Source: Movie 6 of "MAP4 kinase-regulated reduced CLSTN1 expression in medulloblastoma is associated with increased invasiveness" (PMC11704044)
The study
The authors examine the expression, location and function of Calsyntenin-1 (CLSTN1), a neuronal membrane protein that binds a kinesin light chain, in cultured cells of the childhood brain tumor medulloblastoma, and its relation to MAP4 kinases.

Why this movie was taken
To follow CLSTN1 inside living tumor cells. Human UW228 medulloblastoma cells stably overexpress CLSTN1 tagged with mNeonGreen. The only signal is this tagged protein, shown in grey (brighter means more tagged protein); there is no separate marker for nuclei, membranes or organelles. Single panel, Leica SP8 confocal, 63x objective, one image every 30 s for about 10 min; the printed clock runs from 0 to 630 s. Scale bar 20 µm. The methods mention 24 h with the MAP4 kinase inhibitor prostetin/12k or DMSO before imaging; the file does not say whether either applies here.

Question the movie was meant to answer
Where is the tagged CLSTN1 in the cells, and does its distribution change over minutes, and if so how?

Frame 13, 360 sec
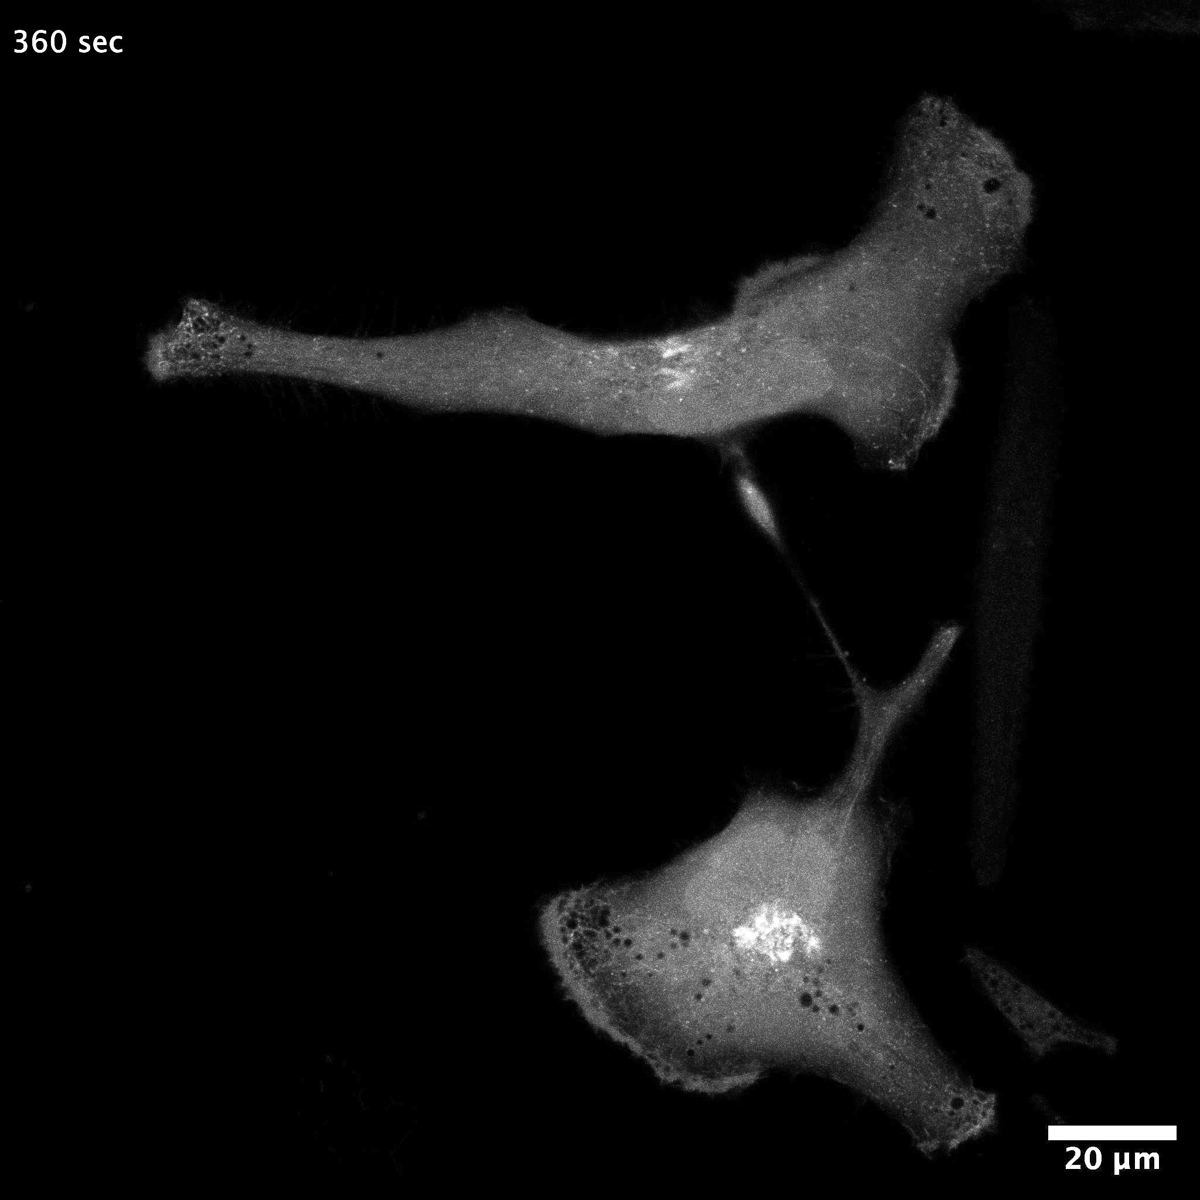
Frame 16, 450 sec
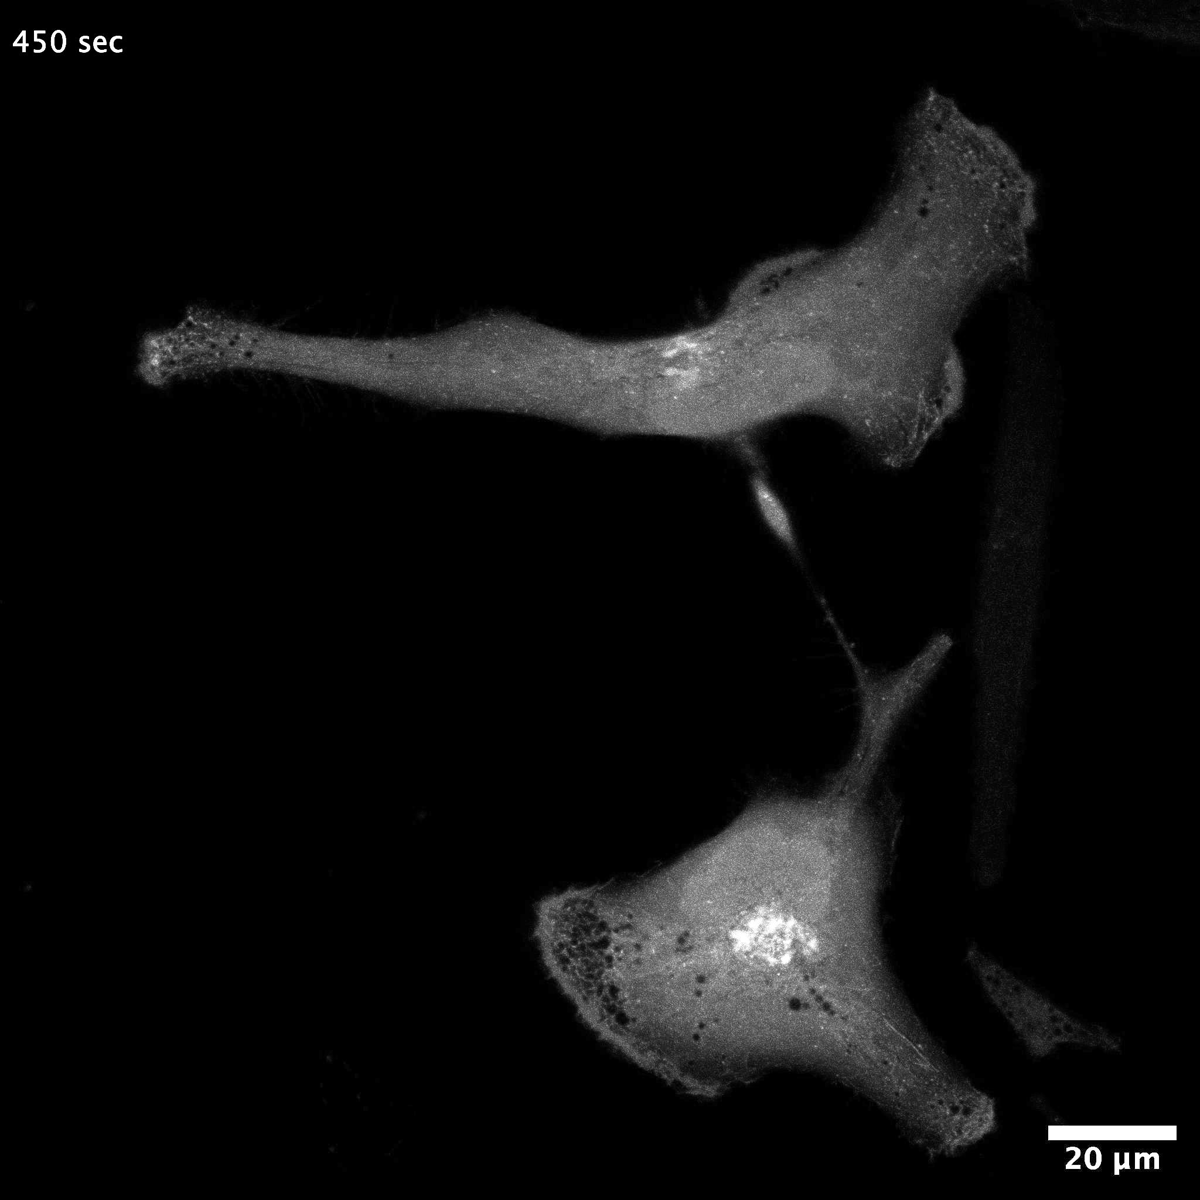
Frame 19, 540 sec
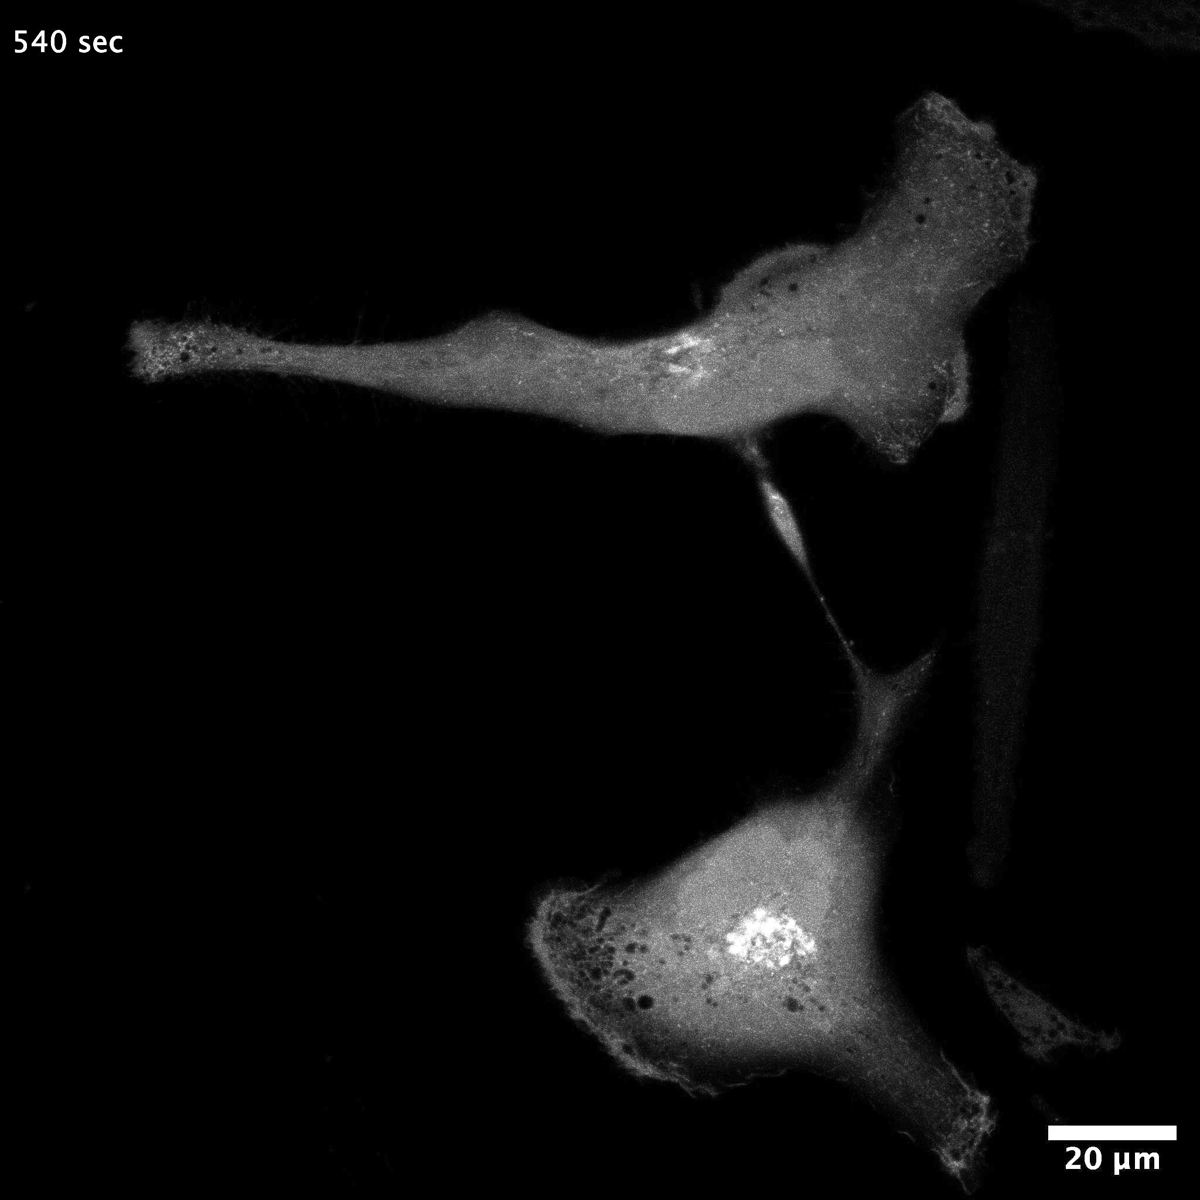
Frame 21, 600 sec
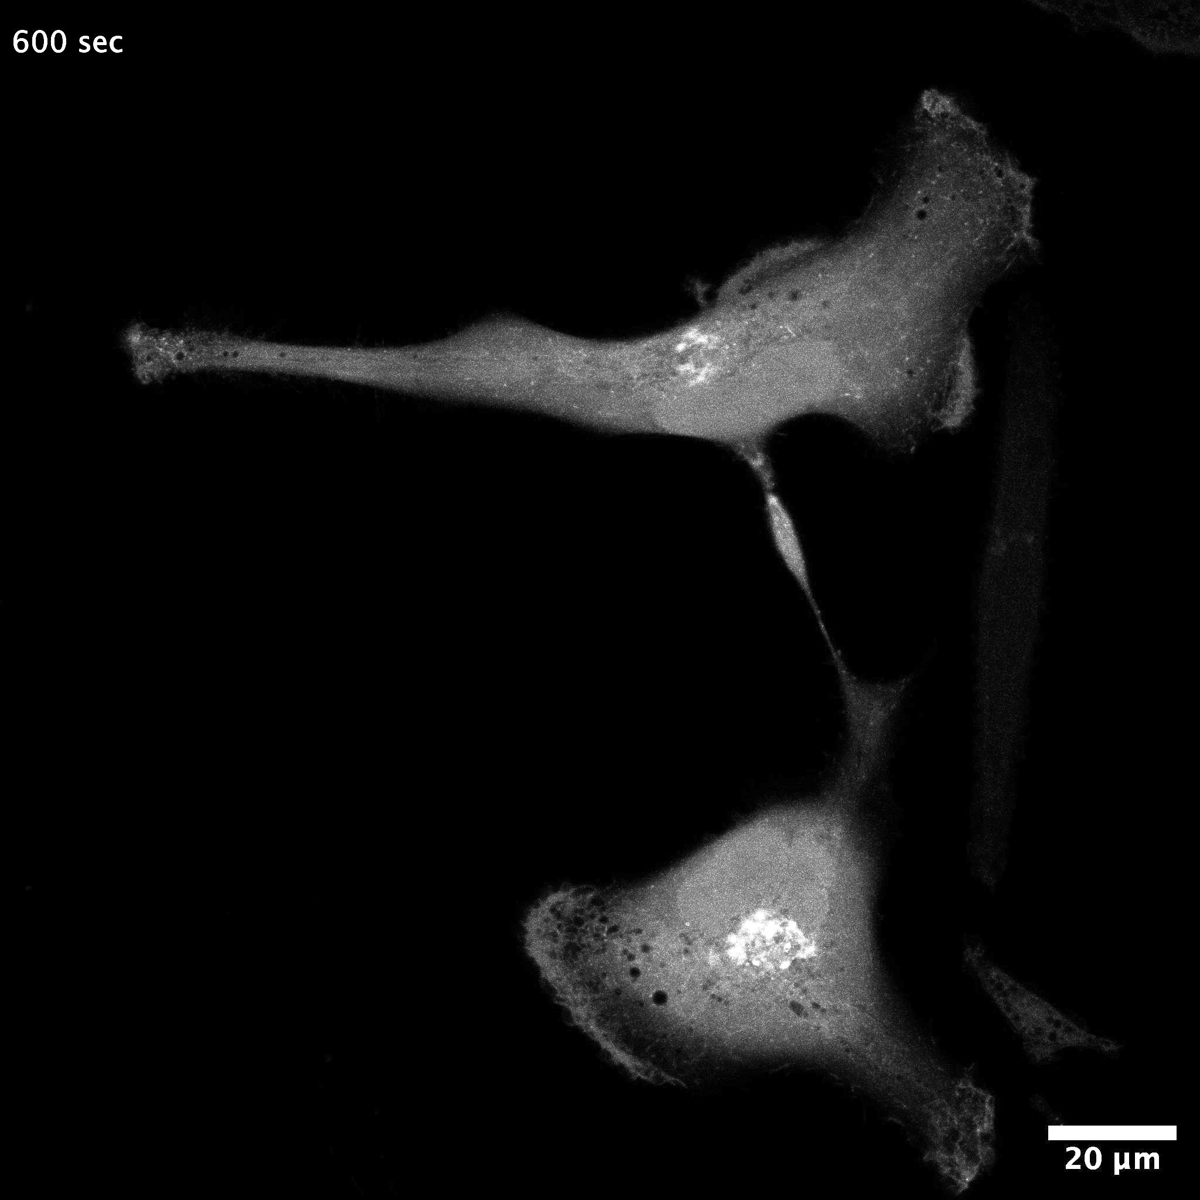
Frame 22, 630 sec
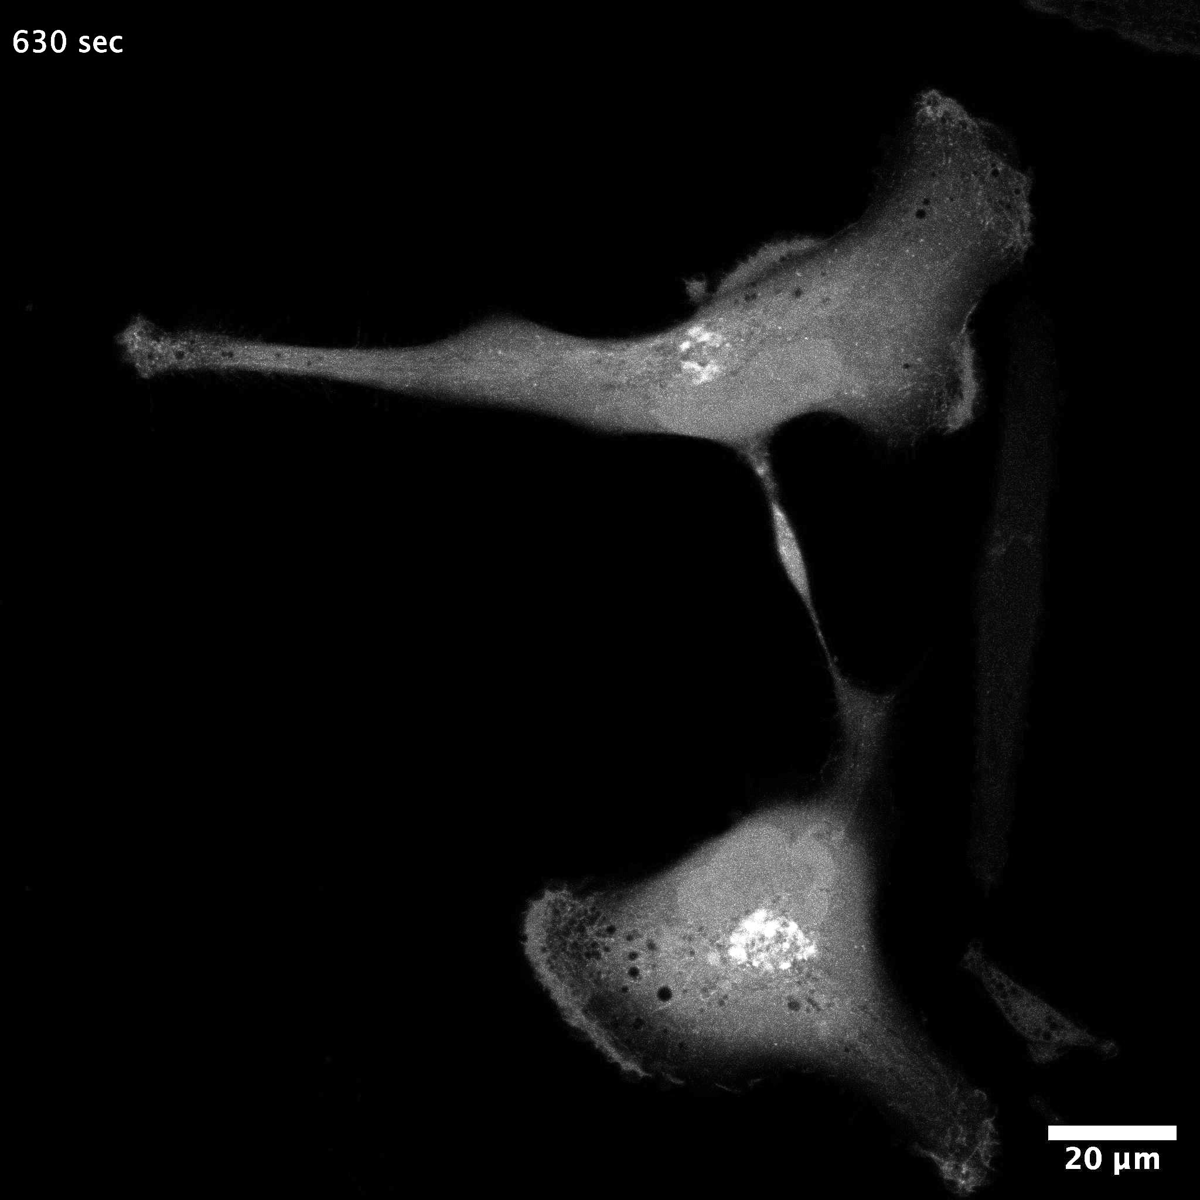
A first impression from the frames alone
The swelling lengthens without obvious thinning, so it may be gaining content rather than only being stretched. Seen: the swelling is about 11 µm long at 360 s and roughly 15 µm at 600–630 s, with similar width and equal or stronger CLSTN1 signal (estimates). Inference: stretching at fixed volume should thin it. Net inflow from the shortening strand or from the upper cell would fit better, which weakens the notes' deformation-only reading. The swelling is far larger than a typical midbody, so it resembles a bulge on a tunnelling nanotube or a varicosity of a process. A focus shift after 510 s could exaggerate the growth.

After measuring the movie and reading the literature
One swelling lengthens; true growth remains unproven
In one pair of tumor cells, a swelling on the connecting thread looks longer and brighter late in the movie, but a focus change alone does the same earlier, and a single optical plane cannot show whether it truly gains material.

Whether this swelling truly grows cannot be decided. The tests that would settle it, a z-stack volume or photobleaching, cannot be run on a one-plane, one-channel movie, and there is 1 swelling in 1 cell pair in 1 movie.

Two medulloblastoma cells are joined by a strand carrying a spindle-shaped swelling filled with tagged CLSTN1. Its apparent lengthening is in the pixels: 9.6 µm at 360 s to 14.8 µm at 630 s at half maximum, with width near 3 µm and summed signal from 99 to 182 thousand grey units. Two other measures agree.

The movie shows how badly one plane reports size. Between 60 and 90 s an evident refocus changed length from 8.3 to 11.3 µm and signal 3.4-fold in one step; both then fell back. A similar step occurs at 510–570 s, when the upper cell and a neighbour brighten and the lower process dims and ruffle-like edges return at the lower cell's foot. In the last three frames, with flat controls, length (15.1, 14.7, 14.8 µm) and signal (191, 192, 182) do not rise. Yet the swelling moves about 4 µm toward the lower cell in 60 s while both Golgi regions stay within 2 px. Part of that motion is shared with the strand, whose lower end moves 8 px.

Whole-field focus is not the full answer. When field brightness is calibrated on the first 12 frames, it underpredicts the swelling's signal in 10 of 10 later frames, and the shortfall grows before the step. From frame 17 to 18 the swelling lengthens 1.8 µm with unchanged controls. Its peak brightness falls at that moment, which suits a changed section or stretching better than filling. Frames 13–17 stay within the earlier range, but the last frame exceeds the best early frame by about 30%.

My best reading (about 65%) is a focus step plus a local shift of a tilted, moving swelling through the plane. The step and the movement are seen; the tilt is inferred. Inflow remains possible (about 22–25%). One proposed source can be dropped: the visible strand loses about 3 units while the swelling gains about 87.

The source paper shows CLSTN1 in strands between cells, including a slightly thickened CLSTN1-mNG strand in Fig. 3G, but I found no mention of growth or movement of a swelling. Fig. 4A crops it out. Moving bulges on thin connections are known (PMC6997949; PMC3302868). What is left is one large, CLSTN1-filled, moving example of unknown identity.

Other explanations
1. Net inflow of material: about 25%. For: the steady rise in f13–19 not predicted by field controls; f22 larger than f4; total line signal (swelling plus strand) rises from 163 to 240. Against: no rise in f20–22; one plane is not volume. Source: visible strand signal falls only from 20 to 17 units over f13–22 while the swelling gains about 87, so the visible strand cannot be the supplier. If inflow is real it would have to come from the upper cell or from out-of-plane material; untested.

2. Fixed-volume stretching: about 10%. For: peak falls as length rises at f17–18. Against: width does not fall. A change in depth cannot be seen.

3. Focus change of the whole field alone: rejected as the sole cause by the f1–12 prediction, although it explains a large part of the f19–20 jump.

4. Bleaching or display scaling: rejected as main cause; controls change by about 10% at f18–20, the swelling sum by about 50%.

The identity of the swelling (midbody remnant, nanotube bulge, varicosity, retraction-fibre swelling) is untested.

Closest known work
PMC11704044 (source, opened): already shows CLSTN1-mNG in a strand between two cells (Fig. 3G c). Differs: still image, no dynamics.

PMC6997949 (opened), nearest outside paper: a review describing bulges moving along 0.2–0.4 µm protrusions in sea urchin and mouse embryos. Same: a moving bulge on a thin connection. Differs: this swelling is much larger (about 3 x 15 µm), carries CLSTN1 and is in tumor cells.

PMC3302868 (opened): mesothelioma nanotubes 'with characteristic bulges representing transported cargo'. No growth measure in the passage read.

PMC11900186 (opened): tension-driven bulging of retraction fibres, mostly at junctions, spherical.

PMC9806176, PMC7226329, PMC4476149 (opened): no match for my bulge keywords.

PMC6334941 (opening only): theory of bodies moving in tethers.

Left as new: only one instance of a large CLSTN1-filled swelling moving in a medulloblastoma strand; its growth is unproven.

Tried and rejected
- My first reading, that field-wide focus explains most of the growth, was narrowed: field brightness fitted on f1–12 (R2 0.72–0.91, largely set by the f3–4 step) left positive residuals in 10 of 10 later frames for both sum and length.
- Rank correlation of the sum with neighbour strip or upper cell was weak (0.35, 0.39; near zero in f4–19). Gap visibility correlated at 0.76 but belongs to the same structure.
- Masks at thresholds 40 and 50 that merged with the collar were dropped.
- An upper-cell box on background (all zeros) was ignored; fixed nucleus, left-edge and foot boxes are confounded by cell movement.
- A small fragment moved 13 px at f21–22 with correlation 0.86; treated as an unreliable match, but it goes against a perfectly still field.
- Strand as source: rejected.

